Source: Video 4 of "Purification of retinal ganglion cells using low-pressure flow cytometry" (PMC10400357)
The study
The authors isolate retinal ganglion cells (RGCs) from postnatal day 2 Sprague Dawley rats, either by immunopanning or by low-pressure fluorescence cell sorting (both using Thy-1), and compare the cells in culture.

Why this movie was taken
It is one of four calcium recordings covering the two isolation methods and two stimuli, 100 mM potassium chloride or 50 µM glutamate. Which method and stimulus this file shows is not stated. The RGCs were grown for 7 days on poly-D-lysine and laminin in glass-bottom dishes, then loaded with the FLIPR Calcium 5 dye, which reports intracellular calcium (brighter when calcium is higher). Single panel, widefield fluorescence, 10x objective, apparently in false colour (dark blue low, through green and yellow, to white high). The stimulus is added by hand with a pipette after a baseline of 60 s (video legend) or 100 s (methods); the methods give a further 200 s of recording. 439 frames; frame interval not stated, no clock or scale bar.

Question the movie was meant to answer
Does calcium in the cultured RGCs change when the stimulus is added, and if so when and in which cells?

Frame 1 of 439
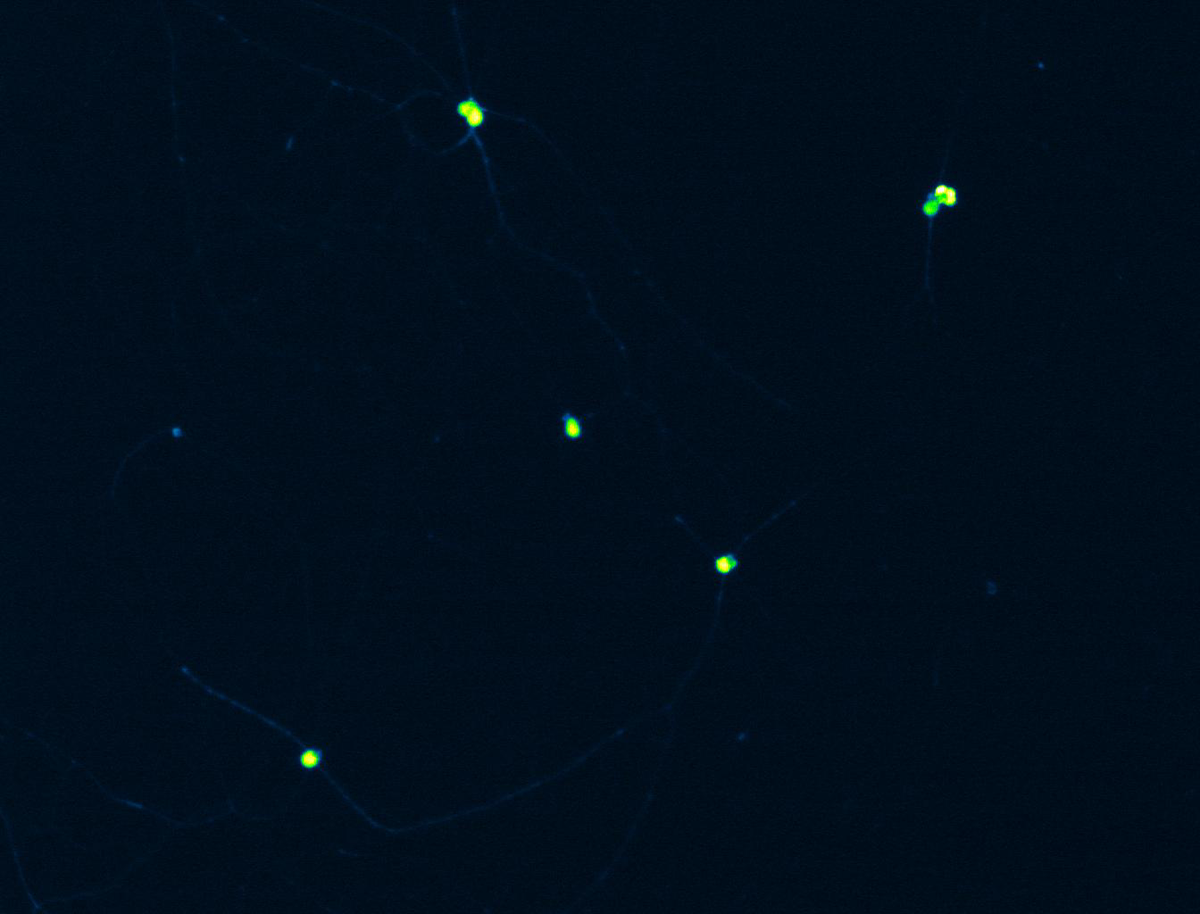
These retinal ganglion cells, the retina's output neurons, have been taken from the newborn rat retina and have survived a week on laminin, where they have regrown neurites. Somata sit alone or in small clumps, and several extend long, thin, branching processes, some passing close to other cells; whether these form synapses cannot be seen. A resting neuron normally holds cytosolic calcium near 100 nM, using pumps and exchangers at the plasma membrane and uptake into the ER. The experiment will challenge that balance. High potassium would depolarise the membrane directly and open voltage-gated calcium channels; glutamate would open AMPA/kainate and NMDA receptors, admitting calcium through NMDA receptors and, via depolarisation, through the same voltage-gated channels. Either response would show that the purified cells remain excitable.

The cells are presumably at rest now, since recording starts before the stimulus. The calcium dye already gives a clear signal in the somata and a faint one in the neurites, but thicker somata hold more dye, so this contrast need not mean higher calcium there. Likewise, the brightest cells, in one clump, may have loaded more dye, have higher resting calcium or be stressed. One frame cannot separate these, so each cell's own baseline is the reference.

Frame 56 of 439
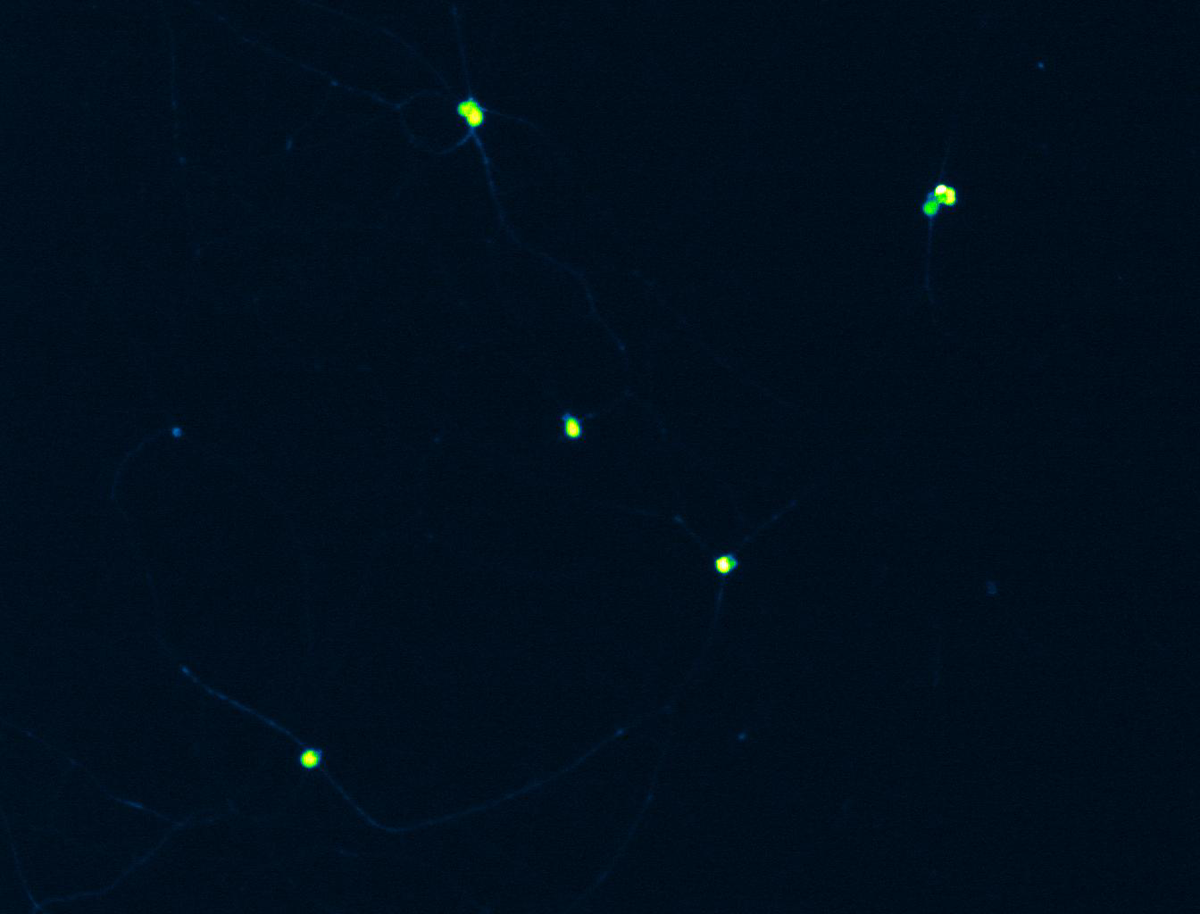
The retinal ganglion cells are holding their calcium broadly steady: entry through leak and occasional channel opening is apparently matched by pumping and exchange. The balance is not perfectly still. The central neuron's signal dips over the first fifteen frames and then climbs moderately by frame 56, and the upper pair wanders up and down over some tens of frames. These drifts are not shared between cells, and the neurites neither sharpen nor fade with them, so focus or lamp changes are unlikely causes; small changes in resting calcium or spontaneous firing are possible. None approaches a large transient.

If frames are about 1 s apart, as the paper's three companion recordings suggest, this is roughly the first 55 s, within either stated baseline, so the stimulus has probably not yet been added. In the intact retina during the first postnatal week, cholinergic waves from starburst amacrine cells drive ganglion cells together (PMC9107963). Purification should remove that input, which may help explain the absence of visible shared transients here.

The brightest clump drifts only slightly, which argues against rapid calcium overload there but does not separate heavy dye loading from chronically raised calcium.

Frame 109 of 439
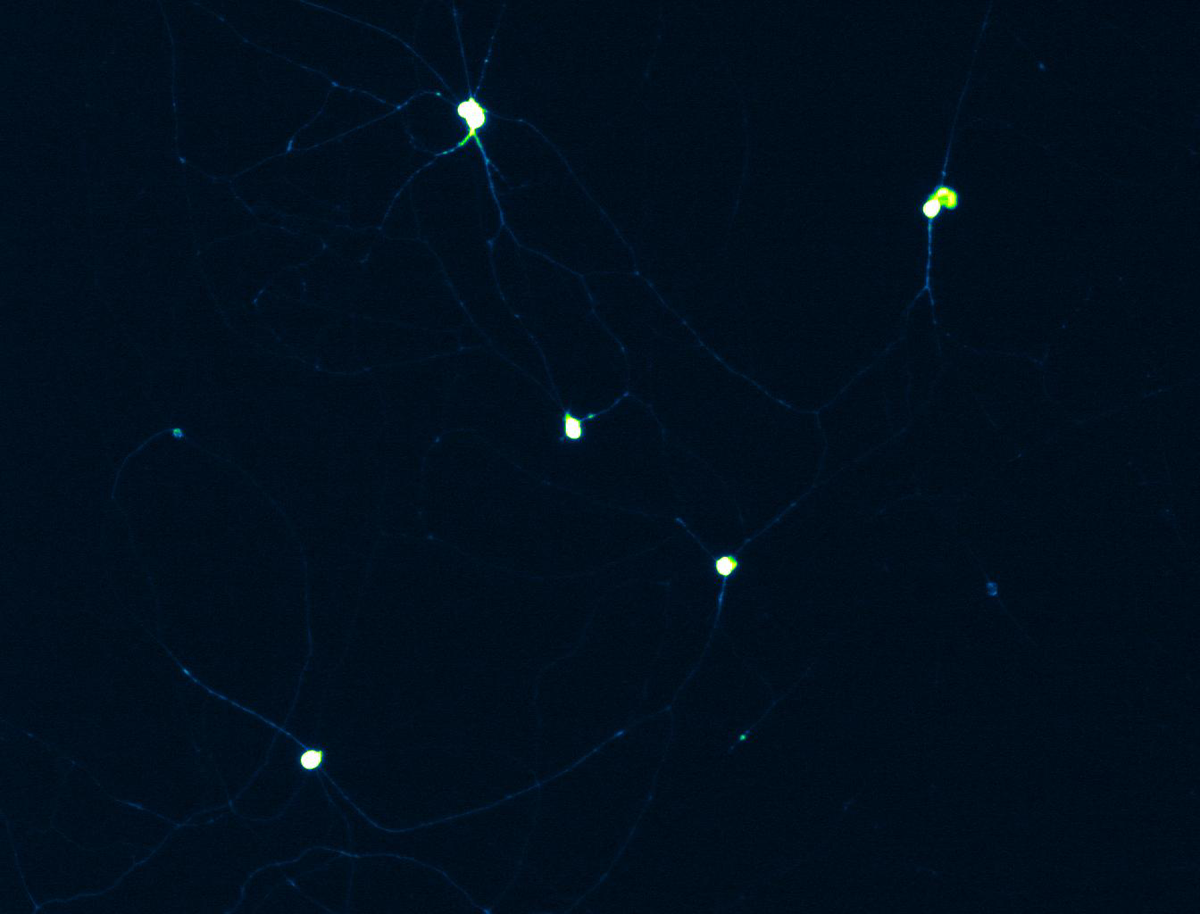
The retinal ganglion cells have just let in calcium almost all at once, most likely because the stimulus arrived. From about frame 104 the image shifts slightly and sharpens, and the somata dim a little by frame 107, as expected if liquid was being pipetted in. At frame 108 the upper pair, the central neuron and the lower left neuron jump to or near the top of the display range together, and the lower central neuron follows by frame 109, so their peaks cannot be compared. If frames are about 1 s apart, the rise comes after some 107 s, closer to the 100 s baseline of the methods than to the legend's 60 s. Such a joint rise in well-separated cells fits a bath-applied drug better than activity spreading through synapses. Probably the membranes depolarised and voltage-gated calcium channels opened; glutamate receptors could add entry, so the stimulus remains unidentified.

Dye signal also rises along the neurites, revealing a far wider arbor, so calcium has probably entered locally along them; the sharper focus helps to show them but does not account for the gain.

In the right-hand clump, the dimmest cell has risen strongly while its brighter neighbours have not yet done so. Their slight dimming belongs to the optical disturbance at addition, so it does not show damage; they may be late or unresponsive.

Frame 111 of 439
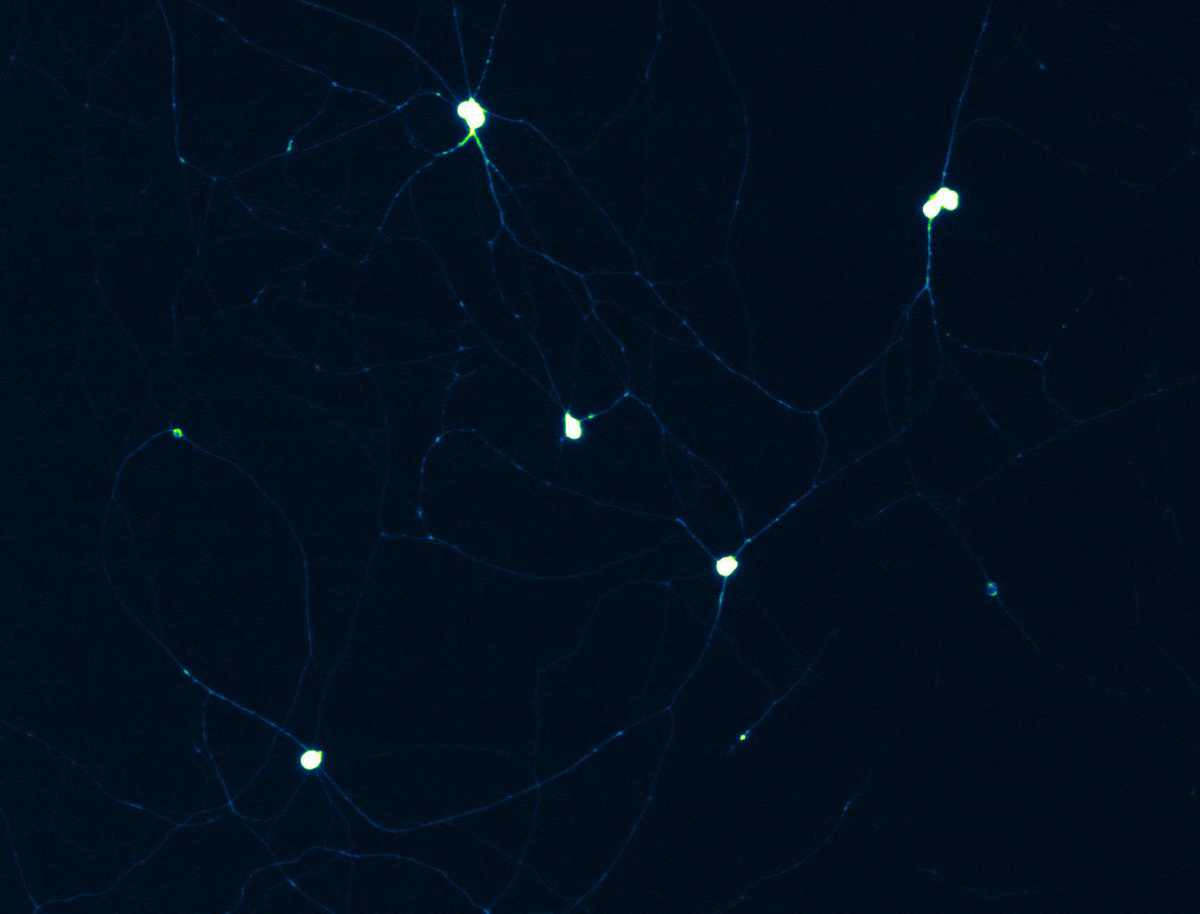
The ganglion cells are still gaining calcium, and the rise now extends through much of their arbors. Fine branches brighten along their length over two frames (about 2 s if frames are 1 s apart), with no visible wave spreading from the somata. Diffusion from the soma would be far too slow over such distances, so calcium is probably entering locally through voltage-gated channels, with glutamate receptors possible too. Focus has sharpened since just before the stimulus, with the neurites about a third narrower, but the signal summed across them has risen more than threefold, so most of the brightening is real.

In the right-hand clump, the brighter cells that lagged have now climbed to the display limit, reaching it mostly at frame 110, one frame after the dim cell. They respond late rather than not at all. Because their touching neighbour rose first, drug arrival alone is unlikely to explain the delay; excitability or receptor and channel content may differ.

Small swellings on distant processes brighten as well, probably varicosities or growth cones whose membranes still admit calcium. Somatic peaks remain hidden by saturation.

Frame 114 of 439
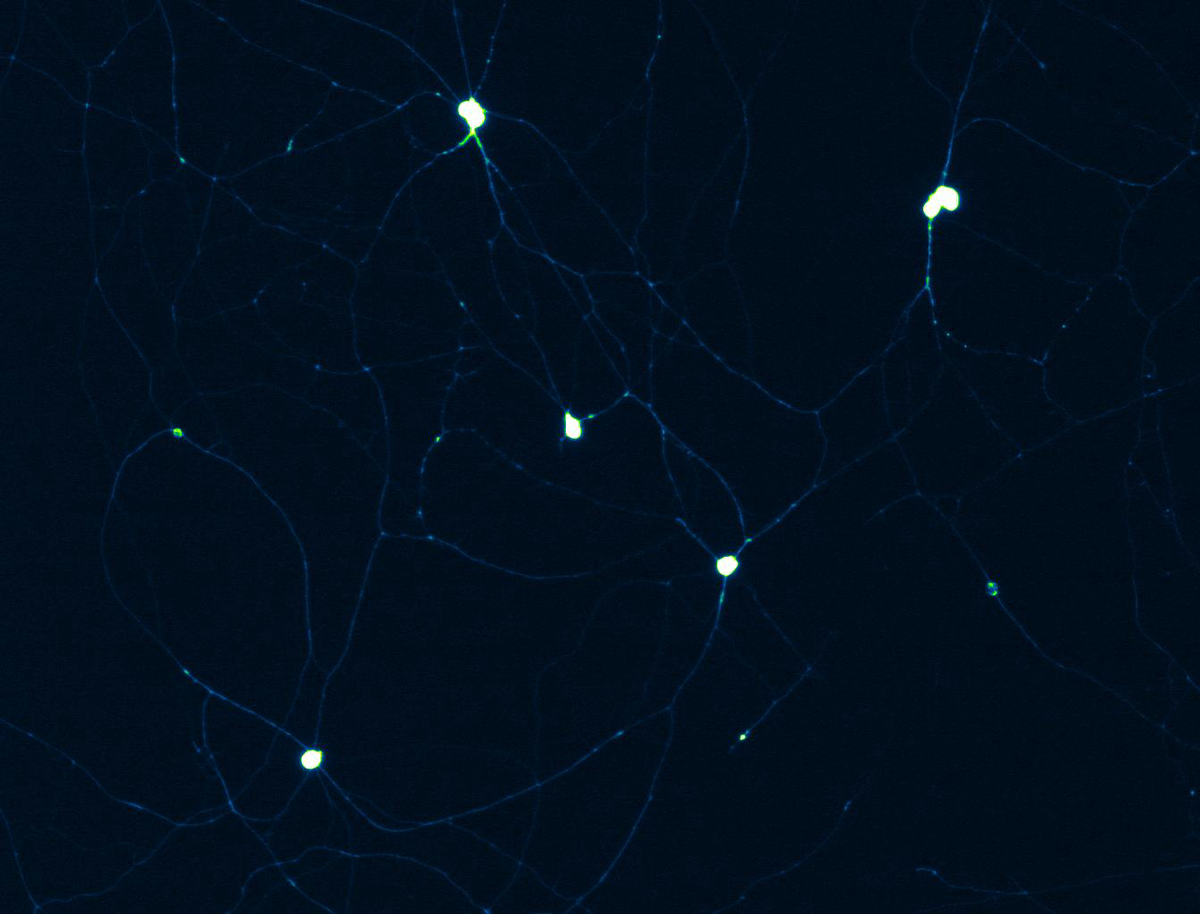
A second set of neurites is now taking up calcium, a few frames after the first. Thin processes that were nearly lost in the background at frame 111 brighten along long stretches by frame 113, most clearly toward the left and right edges of the field, while the earlier-responding branches change comparatively little. Focus is nearly constant over these frames, so it does not explain such selective brightening.

Slow drug mixing could delay the edges, but one late process runs through the central region among branches that were already bright, so the neurites themselves probably differ. They may be thin axons, some from cells outside the field, with a different channel or receptor content, a higher threshold, or less dye that takes longer to show. In rat retina, depolarisation-evoked calcium signals use L-, N-, P/Q- and T-type channels in ganglion cell bodies but only L-type channels in their axons (PMC3885580), so a compartmental difference is plausible. Brightening over such lengths within about two frames again favours local entry after membrane depolarisation over diffusion from the soma.

The somata stay at the display limit, so calcium remains elevated there, with no clear recovery; whether it is still climbing is hidden.

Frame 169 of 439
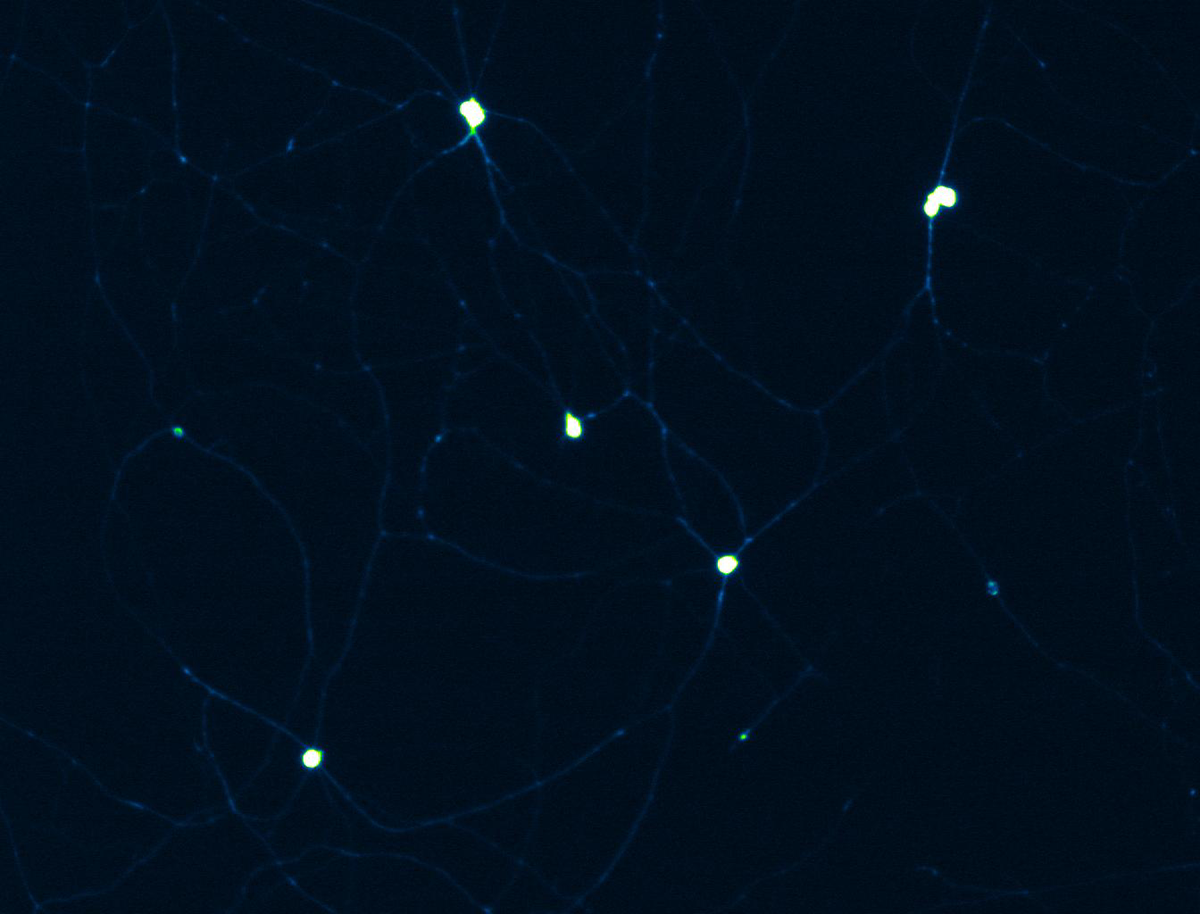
The ganglion cells are now bringing calcium down from its peak, with the neurites showing it most directly. Summed across their width, the neurites have lost about a third of their rise by frame 132 and roughly half by now, so the decline is slowing. The thin processes toward the right edge, which responded late, lose the larger share but stay above baseline, and the distant swellings also lose signal. Focus softens over the same frames and exaggerates the fading by eye, though the summed signal falls too. Bleaching is an unlikely main cause, since the baseline was stable over 100 frames.

No washout is described, so the stimulus is probably still present. Clearance by plasma-membrane pumps, sodium-calcium exchange and uptake into ER and mitochondria has probably overtaken an entry that is weakening, through calcium-channel inactivation or, with glutamate, receptor desensitisation. Thin neurites have much membrane for their volume, which favours rapid extrusion.

Most somata stay at the display limit, but their saturated areas have shrunk by about a fifth since frame 114, so they may be recovering too, although defocus can also shrink them. Saturation prevents a fair comparison of their rate with that of the neurites.

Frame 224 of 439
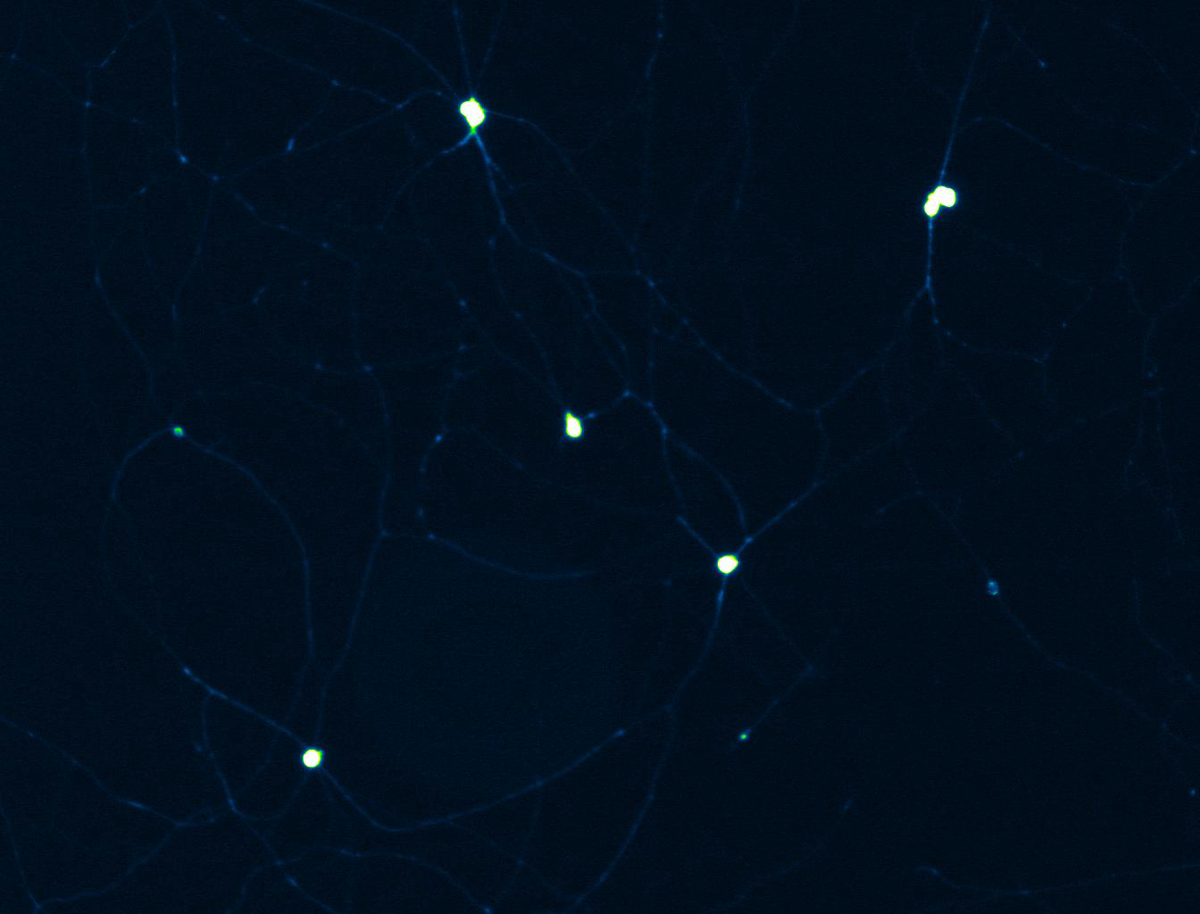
The ganglion cells have settled into a slow, incomplete recovery, with calcium removal probably only a little ahead of entry. Over these 55 frames (about 55 s if frames are 1 s apart), the thin processes toward the right edge fade further into the background. The small swelling near the end of a process below the central neuron also dims gradually, and because it is below the display limit it shows the decline more clearly than the somata do. The main branches lose only a little signal.

With the stimulus probably still in the dish, a residual entry could keep calcium raised: L-type calcium channels inactivate incompletely under sustained depolarisation, and NMDA receptors could contribute if glutamate was used. Mitochondria that took up calcium during the peak may also be releasing it slowly. Bleaching is unlikely to explain most of the fade, because the neurites lost no signal during the 100 baseline frames; a slight further softening of focus may add to it.

The somata remain at the display limit with almost unchanged saturated areas, so their calcium stays well above baseline, but any slow fall within them is hidden.

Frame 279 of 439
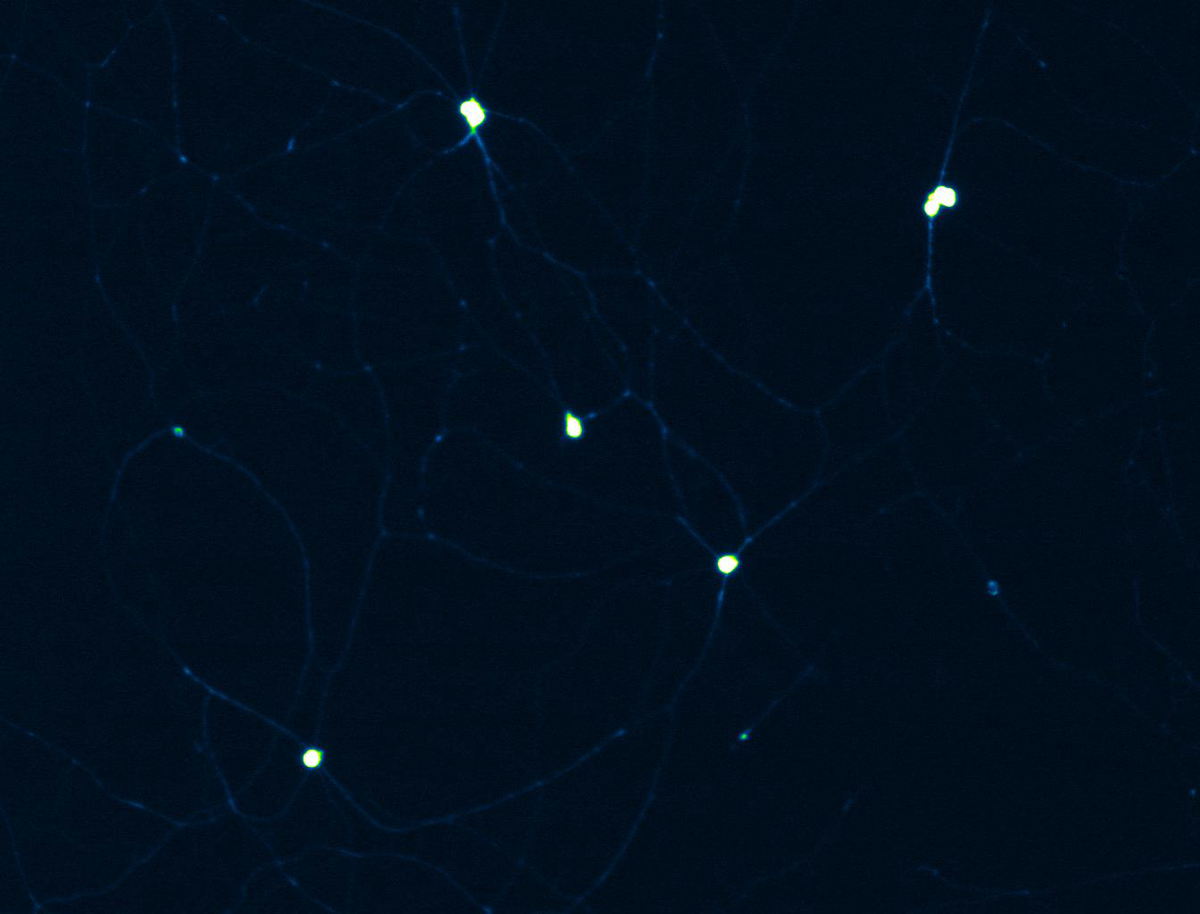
The ganglion cells keep most of their remaining calcium rise, with removal probably just ahead of a residual entry. Over another 55 frames, the somata stay at the display limit while their saturated areas shrink by about 5%. The neurites lose roughly a tenth of their remaining rise, in all parts of the field rather than only in thin distal processes. The swelling below the central neuron, which is not saturated, now changes little, so the slow fall seen there earlier has nearly levelled off. Slight further defocus may contribute to the neurite fade; bleaching is less likely, since the baseline showed none.

No soma shows a visible return toward baseline or a new transient, which fits sustained depolarisation with a small residual calcium entry, though changes above the display limit would be hidden. The neurites remain continuous, without new beading or retraction, so the calcium load has caused no visible structural damage so far; slower excitotoxic injury, which can take hours, cannot be judged here.

